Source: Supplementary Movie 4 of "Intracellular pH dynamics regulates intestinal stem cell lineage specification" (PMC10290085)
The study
The authors grow 3D organoids from mouse small intestine (duodenum), in which stem cells sit in bud-like crypts, and test whether intracellular pH, altered by blocking the Na+/H+ exchanger NHE1 with the drug EIPA, affects which cell types the stem cells produce.

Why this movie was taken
It is the untreated control for a lineage-tracing comparison with an EIPA-treated organoid. The organoid is Atoh1CreERT2;Rosa26tdTomato: with tamoxifen, cells expressing Atoh1 (the secretory-lineage regulator), and their descendants, become tdTomato-positive. Tamoxifen (0.1 µM) was added on day 1 for 24 h before filming and not washed out. Single view: tdTomato appears to be the magenta, over grey bright field. Spinning-disk confocal stacks, 2 µm steps; filmed within day 2 to day 3. The printed clock starts at 00:00 hr and reads 16:00 hr in the last usable frame; the methods state 30-min intervals over 48 h, which 49 frames do not match, so the exact interval is unsure. Scale bar 20 µm.

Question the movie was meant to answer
In an untreated organoid, do the number and position of tdTomato-labelled cells in the crypt region change over time, and does the crypt's shape change?

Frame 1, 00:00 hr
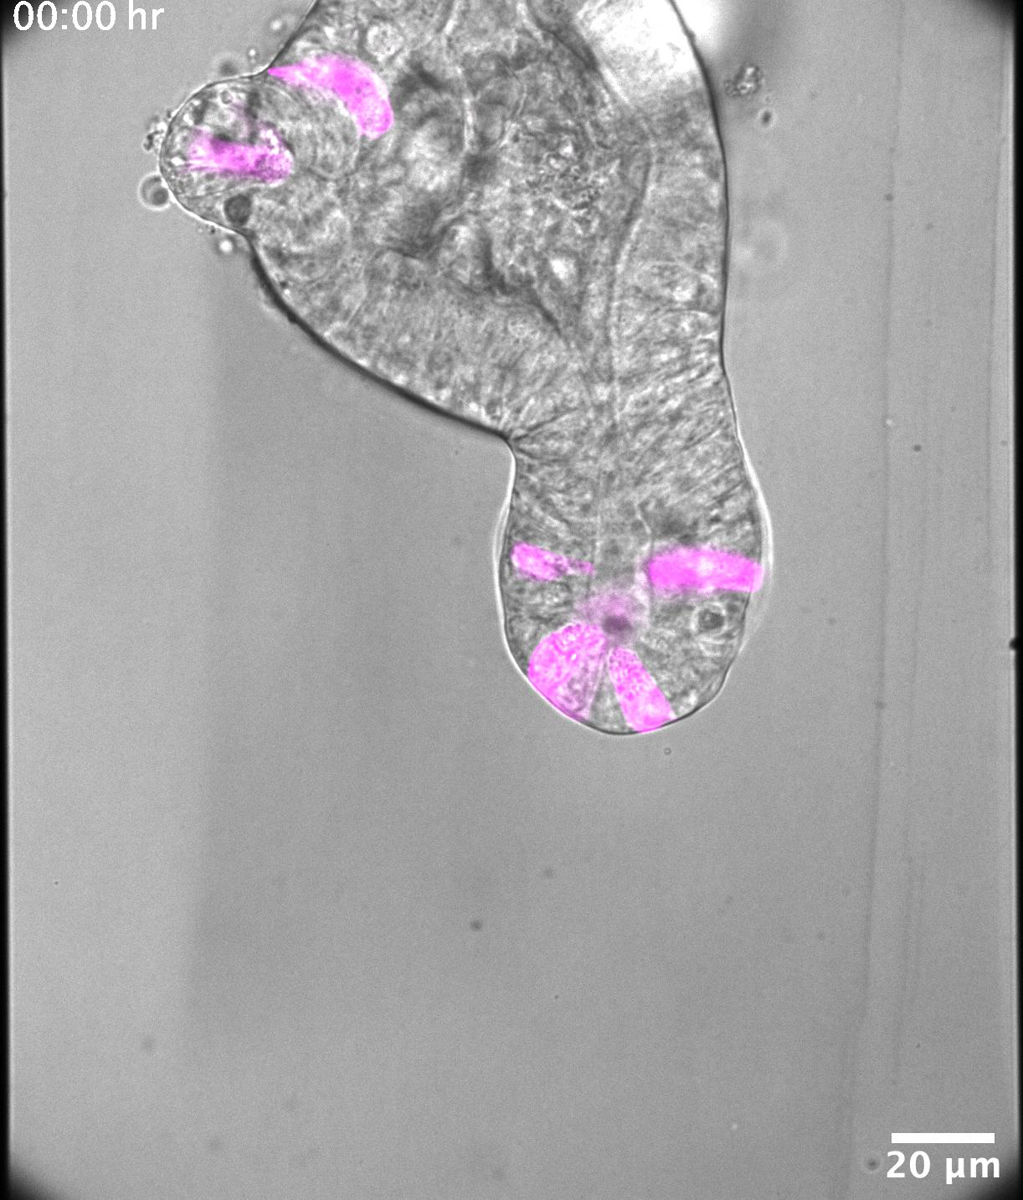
The duodenal epithelium has folded into a closed organoid, a single cell layer around a lumen, with a crypt bud projecting from its villus-like body. In normal crypts, Lgr5-positive stem cells sit between Paneth cells at the base, and their progeny move toward the neck as they choose a fate. Progenitors that escape Notch signalling switch on Atoh1 and become secretory (Paneth, goblet, enteroendocrine or tuft cells), while Notch-active neighbours become absorptive. The study asks whether NHE1-controlled intracellular pH biases that choice, and this untreated organoid supplies the baseline. tdTomato is a permanent record of Atoh1 expression, and because tamoxifen remains, new labelled cells could come from division or from fresh recombination.

At the start the crypt is already well formed, with tall columnar cells packed around a narrow lumen. Labelling is sparse: two or three wedge-shaped cells at the base, and one cell on each flank higher up. The basal cells taper toward the lumen and contain tdTomato-free, granule-like spots, so they are probably Paneth cells. The flank cells span the epithelium and could be secretory progenitors or maturing goblet or enteroendocrine cells. Faint luminal signal may be shed material or an out-of-focus cell. A smaller bud nearby also carries labelled cells.

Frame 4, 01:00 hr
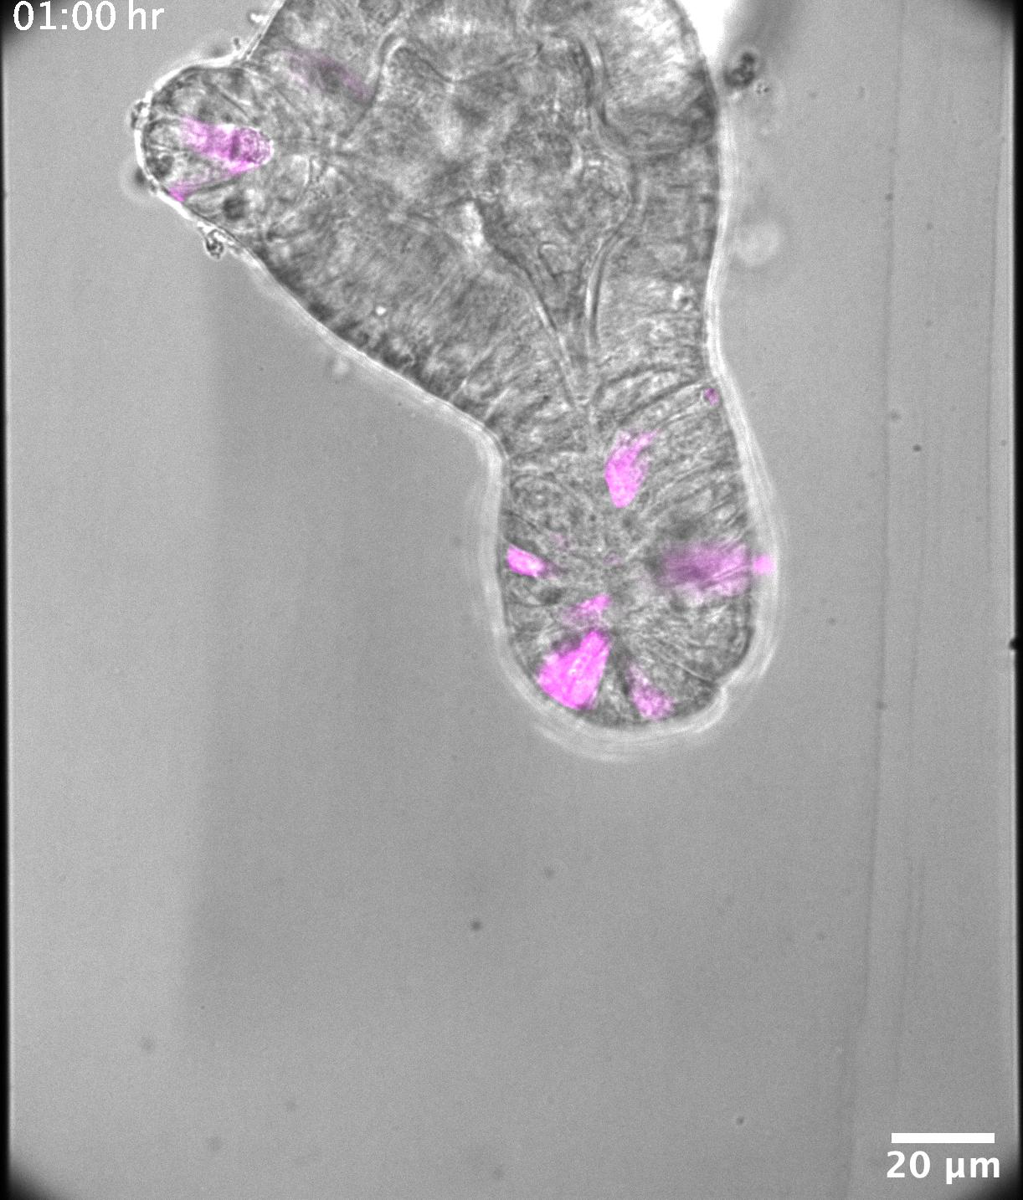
The crypt holds its form over this hour. The epithelium stays a tall columnar layer, pinched at the neck and rounded at the base, and nothing shows that its labelled population has grown. A labelled cell now sits in the neck, well above the flank pair, but it appears at full brightness within about 20 minutes. Cre recombination followed by tdTomato synthesis and maturation normally takes many hours, and no labelled neighbour divides or migrates into that spot. It was therefore probably already labelled and has come into view as the organoid shifted relative to the optical section. The outline blurs and the right flank cell fades at the same time, which fits that reading, so the fading is not evidence of lost label either.

The wedge-shaped basal cells keep their places, as expected of long-lived Paneth cells, although their apparent outlines vary. The neck cell's height suggests a secretory cell that has left the stem-cell zone, but its type cannot be told from tdTomato alone.

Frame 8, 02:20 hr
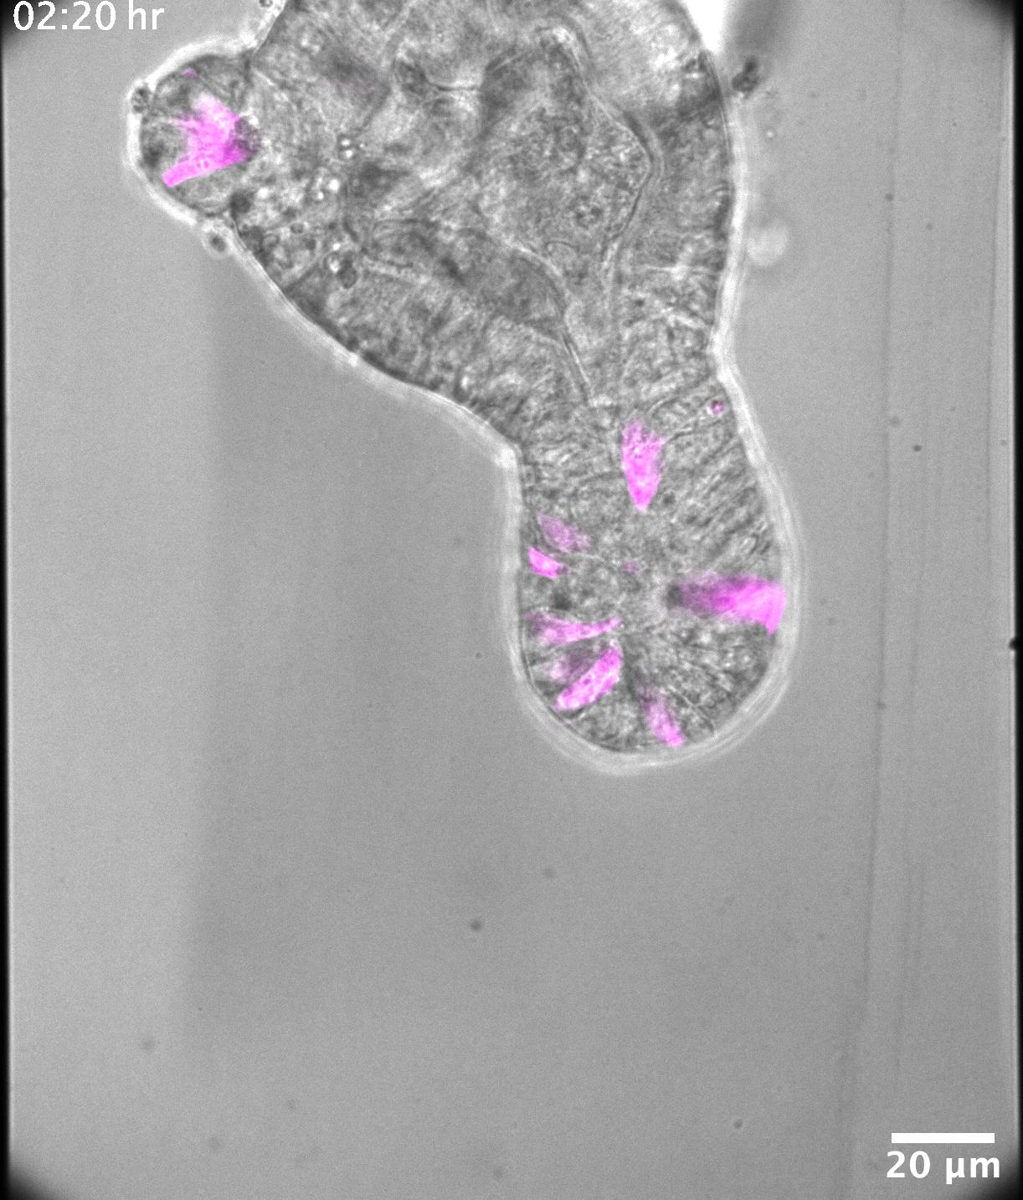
The crypt is lengthening slightly: its base and the right flank cell have moved steadily about 6 µm away from the neck, while the neck cell has hardly moved. Cell growth and division, or luminal pressure, could extend it this way, but the left flank cell does not follow, so the crypt may simply be tilting or turning. The neck stays pinched, and the small notch at the base has smoothed out.

Labelled profiles look more numerous, with two on the left flank and a slender cell above the basal wedges now reaching from the lumen toward the basal surface. No labelled cell is seen rounding up or dividing, and the left flank signals come and go within 20 minutes, so known cells probably entered the focal plane. The right flank cell is bright again, supporting the view that its earlier fading was optical. The presumed Paneth cells remain at the base. There is still no firm evidence of new secretory cells.

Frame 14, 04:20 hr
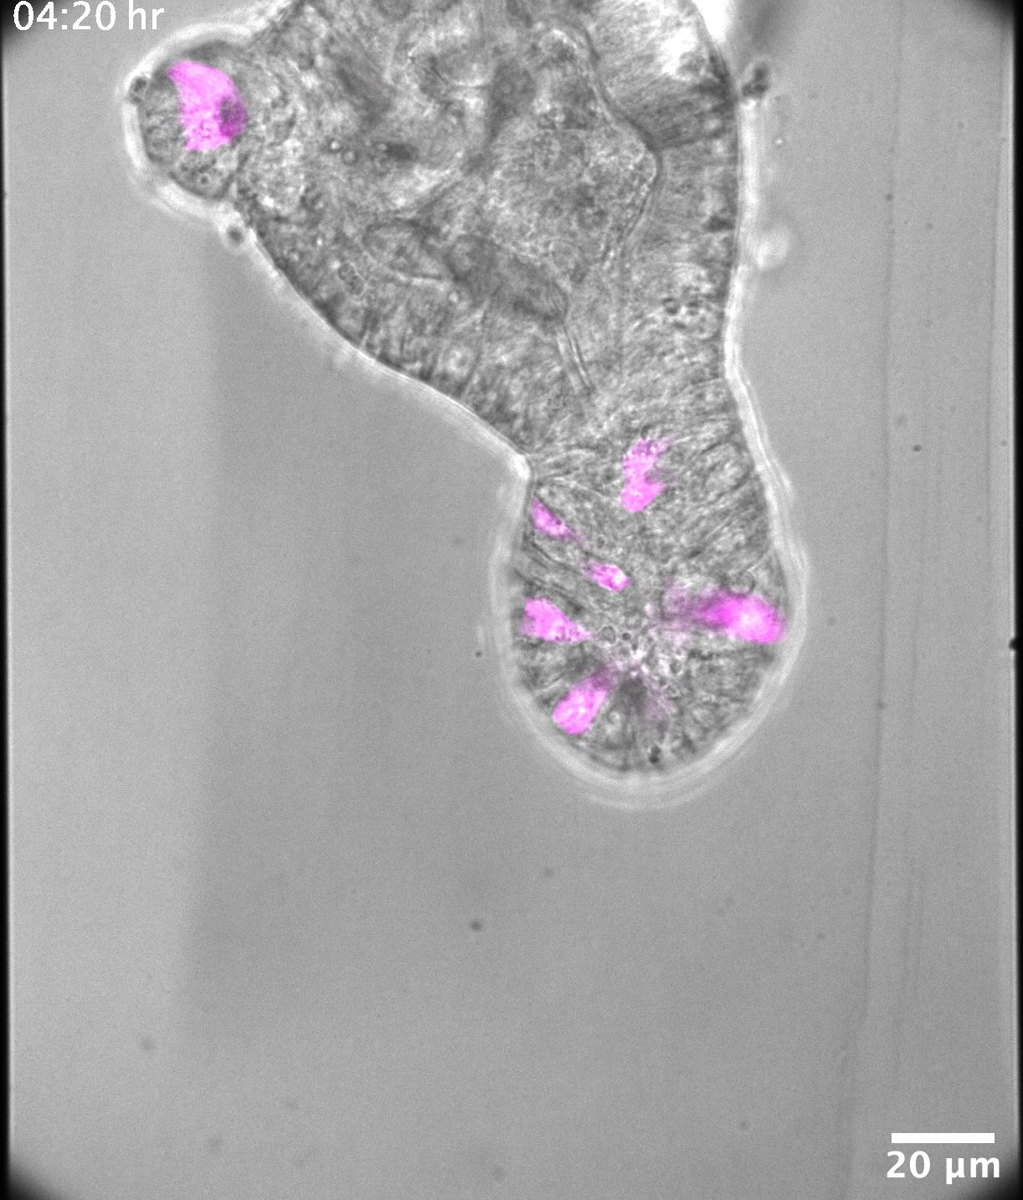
The crypt is still growing out slowly. Its base advances about 7 µm, roughly twice as far as the neck, so part of this is real lengthening and part is the whole bud shifting. The leftmost basal wedge moves about 5 µm with the base while the neck cell moves only about half as far, as expected if tissue is added or stretched between them; unlabelled progenitors probably drive it, though no division is resolved.

The neck cell bends into a C around an unlabelled round area at about 03:00, then straightens within 40 minutes. A neighbour rounding up for mitosis could push it aside, but a mucin store or an oblique section could look similar. At 03:20 a thin thread runs from it to the right basal surface, so it still spans the epithelium and keeps a basal foothold.

Labelled cells have not clearly increased. A small profile beside the lumen enlarges gradually, probably a cell's apical end entering focus, while a basal wedge fades. The two left-flank profiles noted earlier now read as one elongated cell, so they were probably a single cell.

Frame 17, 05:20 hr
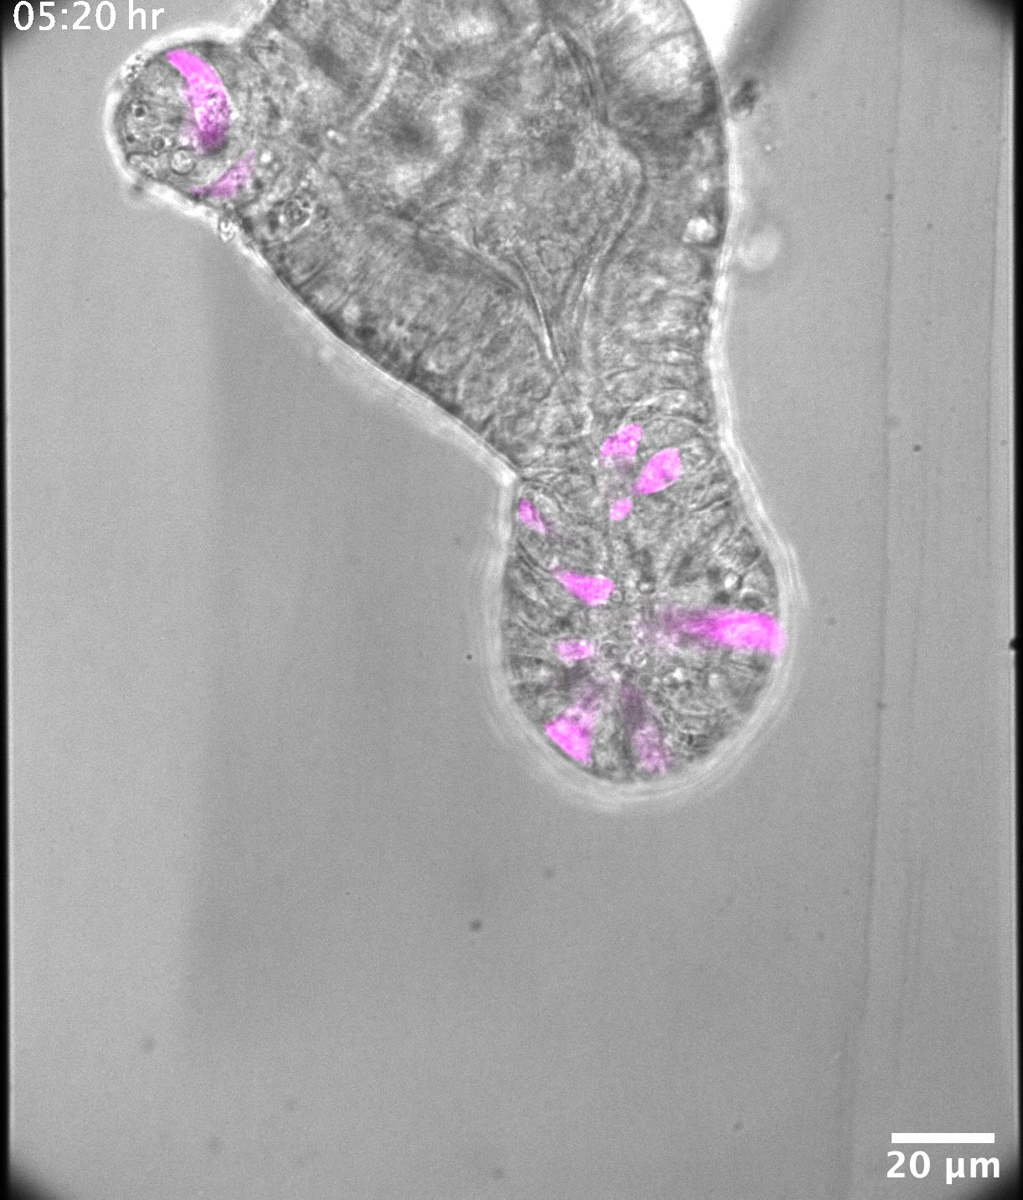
A labelled cell in the crypt neck has probably just divided, the first sign here that Atoh1-traced cells can add to their number by proliferation. At 04:40 a smooth tdTomato-positive cell about 13 µm across had rounded up beside an irregular labelled neighbour. Twenty minutes later the sphere had become two touching lobes, and now two separate, smaller profiles lie below the neighbour. Rounding and splitting within 40 minutes fits mitosis: other intestinal organoid cells round up near the lumen, divide, then return to a columnar shape (PMC5702049). Progenitors that express Atoh1 can keep proliferating in mouse gut (PMC6138952). Chromosomes are not visible, so overlapping cells crossing the focal plane remain possible. The "neck cell" of earlier notes was therefore probably at least two adjacent labelled cells.

Elsewhere, gains and losses look optical: a basal wedge regains signal while a left-flank cell shrinks from view, and the smaller bud reveals another labelled cell as its granular interior sharpens. The crypt remains pinched at the neck and its outer edge at the base barely advances.

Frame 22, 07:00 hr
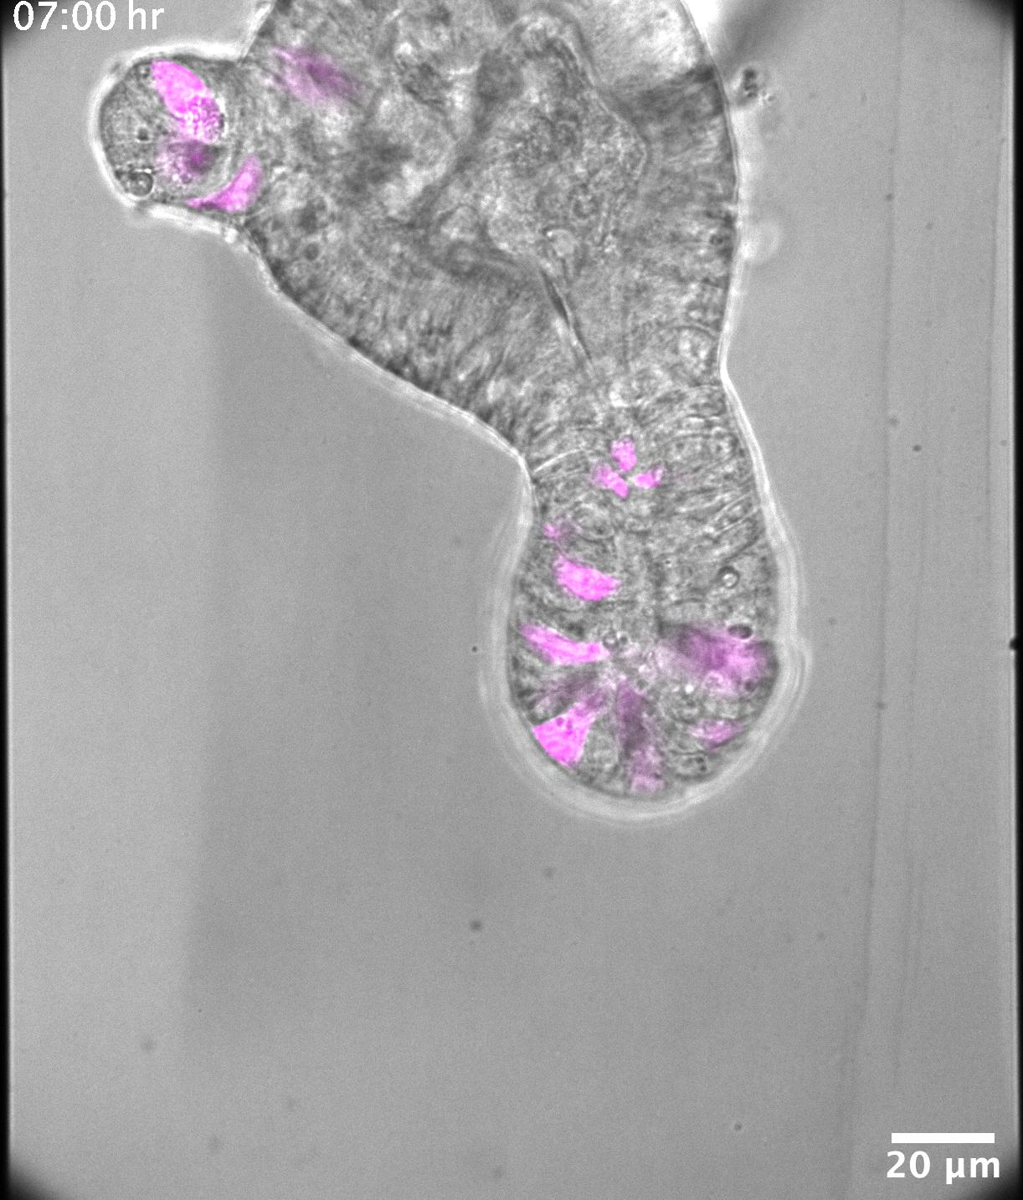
The labelled neck cells are settling back into the epithelium as columnar cells, which supports the suspected division. One of the presumed daughters lengthens until its tip lies about 3 µm short of the basal surface at 06:00. By 07:00 three small profiles meet near one point by the lumen, probably the apical ends of the three cells as their bodies leave focus, so their shrinkage is not loss.

On the left flank, two profiles seem to join at 06:40 into one strand running from basal surface to lumen and curving around a round unlabelled neighbour, possibly in mitosis or swollen with mucin. By 07:00 they are separate again, a dim profile above a plump one, so they may be two neighbouring cells rather than the ends of one. The small luminal profile below them does prove to be a spanning cell.

At the right of the base, a trace at 06:20 grows into a small, dim labelled cell by 07:00; slow entry into focus is likelier than recombination, but its gradual rise leaves both open. New signals around the smaller bud come with refocusing of its interior. The right side of the neck indents from 06:40 while the base advances only 3–4 µm, so the crypt may be becoming better demarcated, though a changed section could contribute.

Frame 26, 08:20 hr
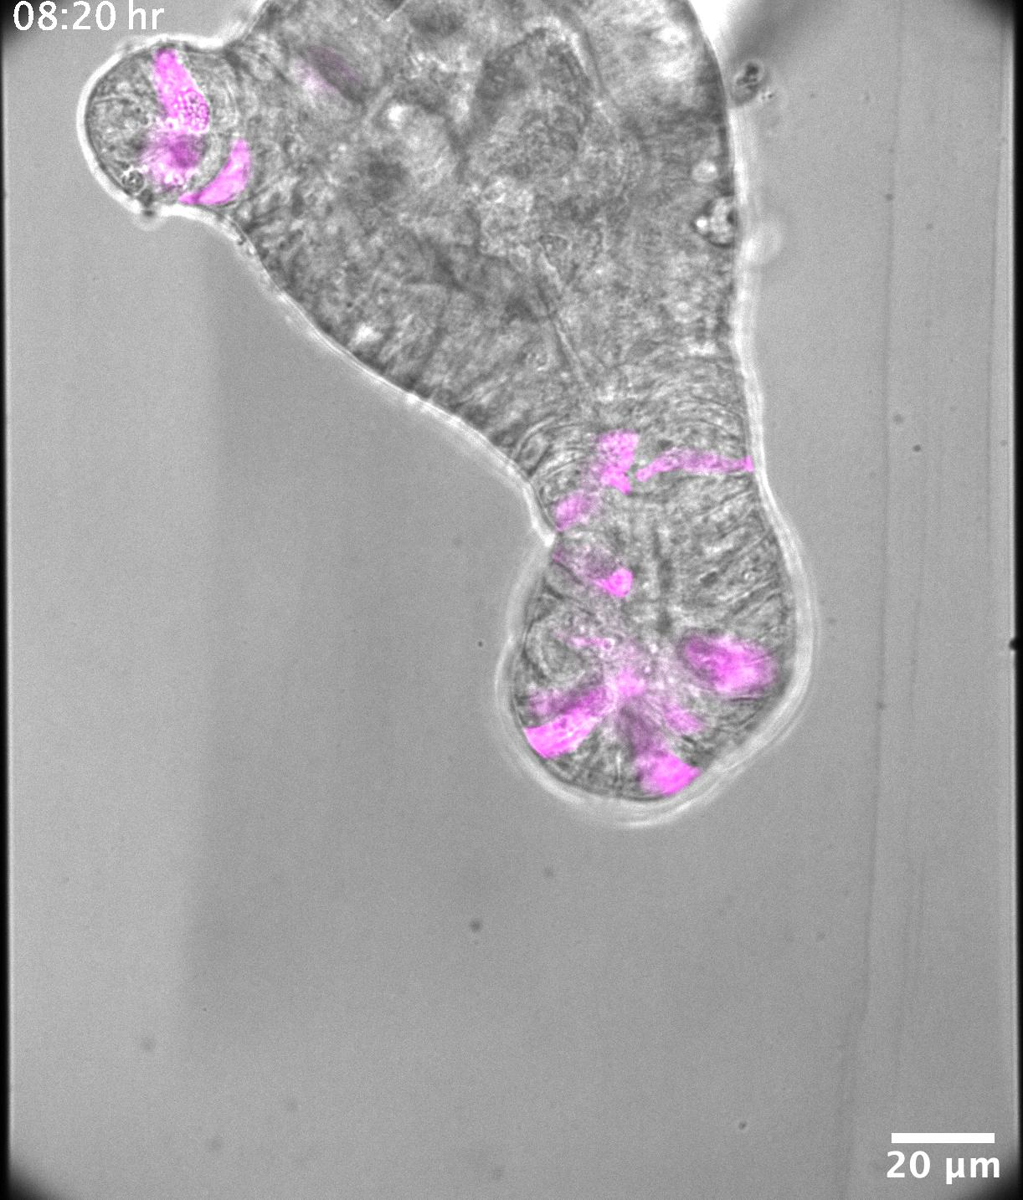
The crypt's boundary is being reshaped: on the left side of the neck the epithelium folds into a sharp crease about 15 µm nearer the base than the earlier bend, most abruptly between 08:00 and 08:20. The base barely advances, so the bulb below the crease is shorter, not longer. In other crypts and organoids, hinge cells at this boundary constrict basally, which requires Rac1 (PMC7644937), and could drive this. The right-side indentation has smoothed out, so I would no longer read it as progressive demarcation.

One of the three small neck profiles proves to be the apical end of a slender cell reaching the right basal surface: the right-hand presumed daughter now spans the epithelium. The left-flank pair lies on opposite sides of the crease, so they are probably two cells. Below them, another labelled cell disappears after 07:40 as a large rounded unlabelled area appears in its place, perhaps a swollen or rounding neighbour displacing it.

The dim cell at the right of the base persists and becomes a wedge pointing to the lumen, and diffuse tdTomato begins to gather there, probably from labelled cells out of plane. A basal wedge brightens too quickly for new recombination, so a real increase in labelled cells remains unproven.

